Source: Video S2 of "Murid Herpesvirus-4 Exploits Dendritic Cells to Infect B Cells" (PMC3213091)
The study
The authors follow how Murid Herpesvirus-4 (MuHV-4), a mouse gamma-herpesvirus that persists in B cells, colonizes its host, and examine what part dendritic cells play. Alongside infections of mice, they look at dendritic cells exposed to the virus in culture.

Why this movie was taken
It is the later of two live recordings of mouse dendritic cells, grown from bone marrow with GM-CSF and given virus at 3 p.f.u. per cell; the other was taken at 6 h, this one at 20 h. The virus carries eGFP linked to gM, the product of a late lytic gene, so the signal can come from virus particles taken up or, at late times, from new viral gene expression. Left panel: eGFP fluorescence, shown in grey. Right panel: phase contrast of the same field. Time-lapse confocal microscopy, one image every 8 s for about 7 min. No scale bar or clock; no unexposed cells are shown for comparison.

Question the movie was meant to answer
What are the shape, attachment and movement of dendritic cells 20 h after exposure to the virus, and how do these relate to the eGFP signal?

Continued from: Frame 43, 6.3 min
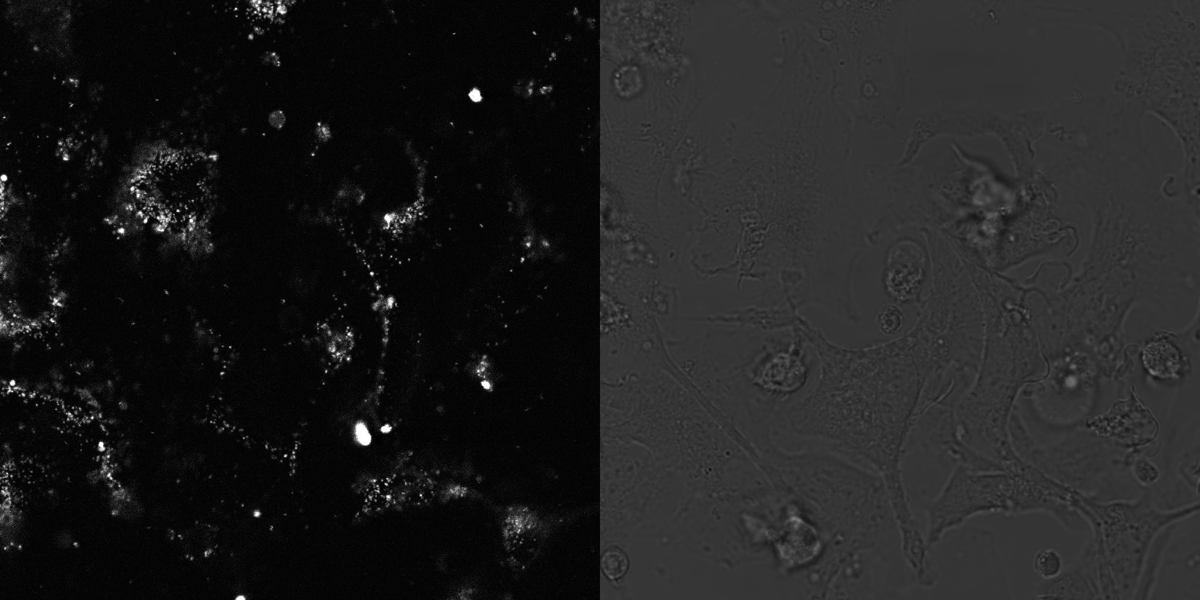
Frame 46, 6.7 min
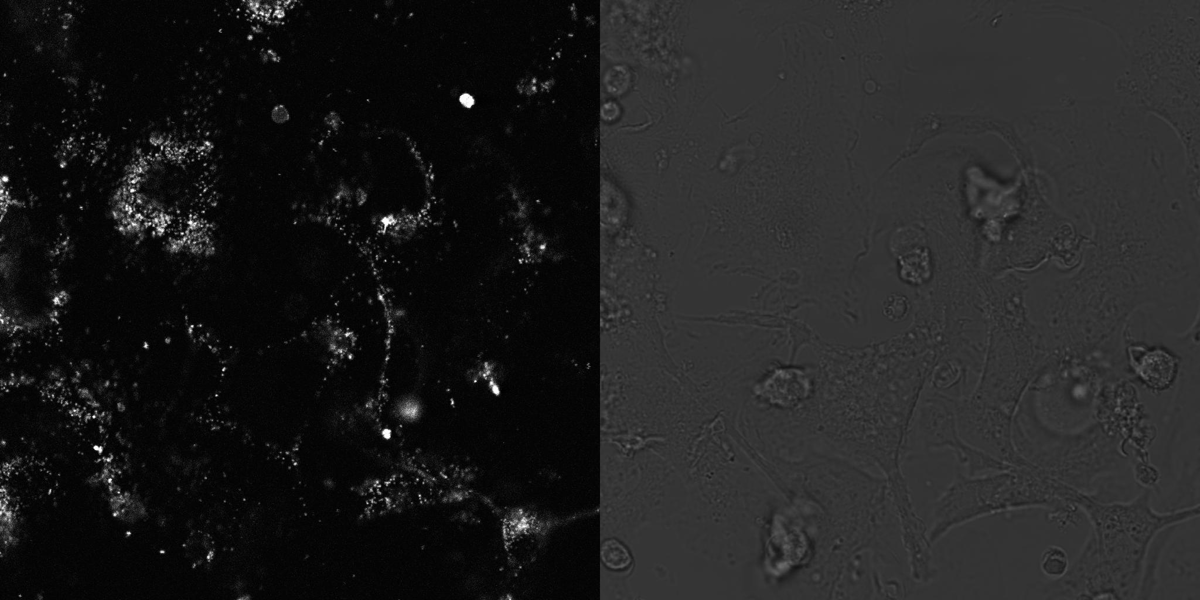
The spread cells are active and one is retracting: the gM-lined edge beneath the uppermost cell has kept moving outward since 6.3 min, widening the cell-free gap it borders. Ruffles move from site to site. The lacy ruffle over the cell with the perinuclear pool is gone by 6.4 min, and fresh folds stand up over other spread cells by 6.7 min, while the one beside the dead round cell persists. This fits local bursts of actin assembly, probably exploratory or macropinocytic, though no uptake is visible. The ghost keeps its pale disc and bright compact body, so its rim has not recovered.

The living loose cells still alternate: the lower one becomes a smooth sphere by 6.6 min and is drawn-out and folded one frame later, while the uppermost pulls its long veils into blunt lobes. Neither crawls away.

The large gM-eGFP body beside the branched process turns, blurs by 6.6 min and drifts aside, so it is floating free rather than engulfed. Its small companion stays at the process, probably tethered. Puncta sharpen together in several spread cells, pointing to focus rather than a burst of gM synthesis, and the branched process again resolves into beads.

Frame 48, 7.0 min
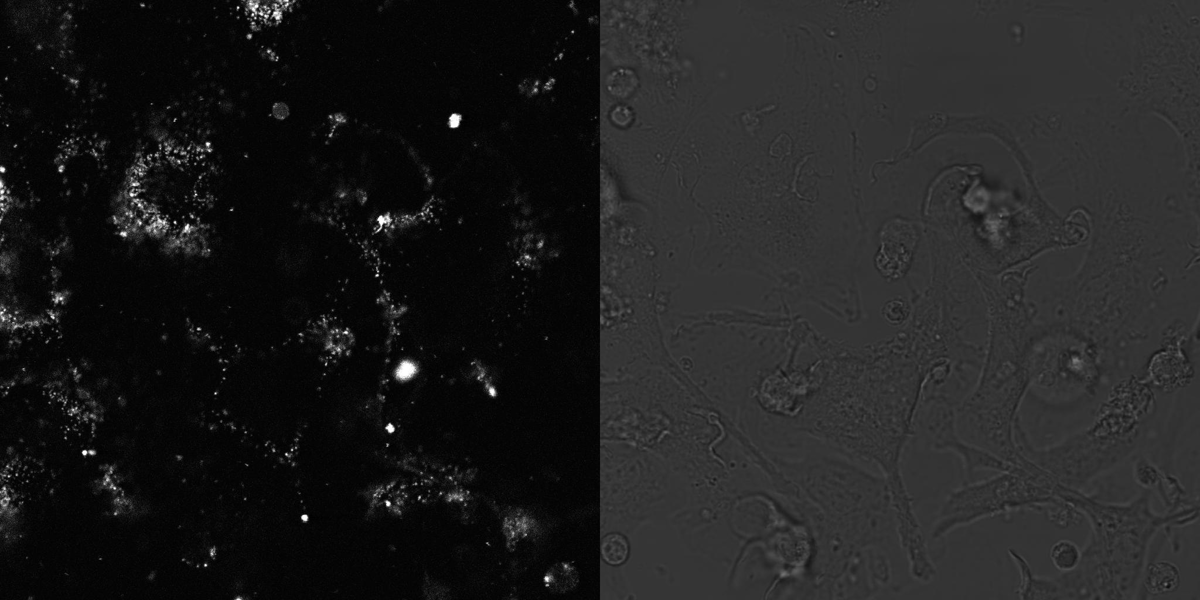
The uppermost loose cell opens from blunt lobes through a wedge into a broad, thin, sharp-edged sheet within about 15 s, the clearest veil-like protrusion yet and probably driven by actin. The lower cell rounds up, then throws out broad veils, while the edge cell grows short points and loses most of them. The gM-lined spread-cell edge has nearly stopped and now frames the gap around the uppermost cell. New folds rise over other spread cells.

Through 7 min, most loose cells have reshaped constantly with little net travel, but two took one-way paths: the branched cell's neighbour remains flat, and the round cell remains a pale, swollen ghost around bright compact material.

The large gM-eGFP body nearly vanishes, then returns bright and slightly displaced, confirming that it floats through the focal plane, while its small companion stays at the process. A short gM-eGFP-positive strand curls from the bright cluster beneath the uppermost cell, perhaps a membrane thread or tethered particle.

The perinuclear pool stays punctate without sustained gain, but seven minutes is too short to exclude slow gM synthesis. Signal still goes mainly with spread, anchored cells; without unexposed cells, that is association, not proof that virus caused the spreading.

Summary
GM-CSF bone-marrow cultures mix dendritic cells with macrophage-like cells, which remodel actin to probe and sample. In mice, most MuHV-4 reaching B cells has passed through a myeloid cell (PMC3447751). At 20 h, flat, anchored cells with long processes carried most visible gM-eGFP, while loosely attached cells reshaped above or between them. Most loose cells cycled out of step between compact, ruffled and drawn-out forms; the uppermost at the end opened a broad sheet at 7.0 min. Two took one-way paths. The branched cell's neighbour flattened from 2.5 min into a gM-edged sheet by 3.7 min and stayed flat. A smooth round cell blebbed and lost its refractile rim at 5.2 min, and by 6.3 min was a pale, swollen ghost around a bright compact body: probable lytic death. Spread cells ruffled from 0.9 min without crawling away, but their edges moved: a gM-lined strand shifted about three-quarters of a loose-cell width, and an edge beneath the uppermost loose cell retreated by more than one width between 2.4 and 6.7 min. The perinuclear puncta changed mainly with focus. One bright gM body drifted across more than half the field, past several cells, without visible uptake.

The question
The movie answers partly. It shows spread, anchored cells with long processes (0.0, 4.6 and 7.0 min) and loose cells that reshape within 8 to 15 s with little net travel (2.4, 6.0 and 7.0 min). These are states more than fixed types, since one loose cell became flat. gM-eGFP goes mainly with spread cells, around a probable nucleus, along processes and at free edges. Most loose cells show little, although thin optical slices could miss signal in raised cells, and the cell that flattened already had a gM-dotted margin. The companion 6 h recording, of another field, already contains both flat and loose cells, so these shapes are not peculiar to 20 h. The movie does not show whether virus causes spreading or the death, since unexposed cells are absent, or whether signal is retained virus or new gM. Cell types are unmarked, and seven minutes cannot exclude slow migration.

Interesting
1. The round cell went from intact to bleb-covered between 5.1 and 5.2 min, then to a ghost by 6.3 min, with little gM-eGFP of its own. Death is likely because its rim never returned while its neighbour stayed sharp; the pathway, and any link to virus, are unknown. Test with a viability dye, annexin V, caspase and gasdermin inhibitors, and unexposed cultures.

2. A gM-dotted loose cell flattened within about a minute (2.5 to 3.7 min). The flattening is clear, its trigger a guess. If signal tends to precede spreading, virus could promote adhesion; if uninfected cells do the same, it is ordinary dendritic-cell behaviour. Test by following many cells from exposure onward, with adhesion and actin reporters.

3. A gM-lined spread-cell edge retreated in one direction while the loose cell above it cycled in place. Contractility of the spread cell is likelier than pushing, but unproven. Faint gM rings apart from cell bodies (6.0 and 7.0 min) coincide with rounded bodies in phase contrast, so they may be blebs or cell fragments able to carry viral protein. Test with myosin inhibition, membrane and capsid stains, and infectivity of the isolated bodies.

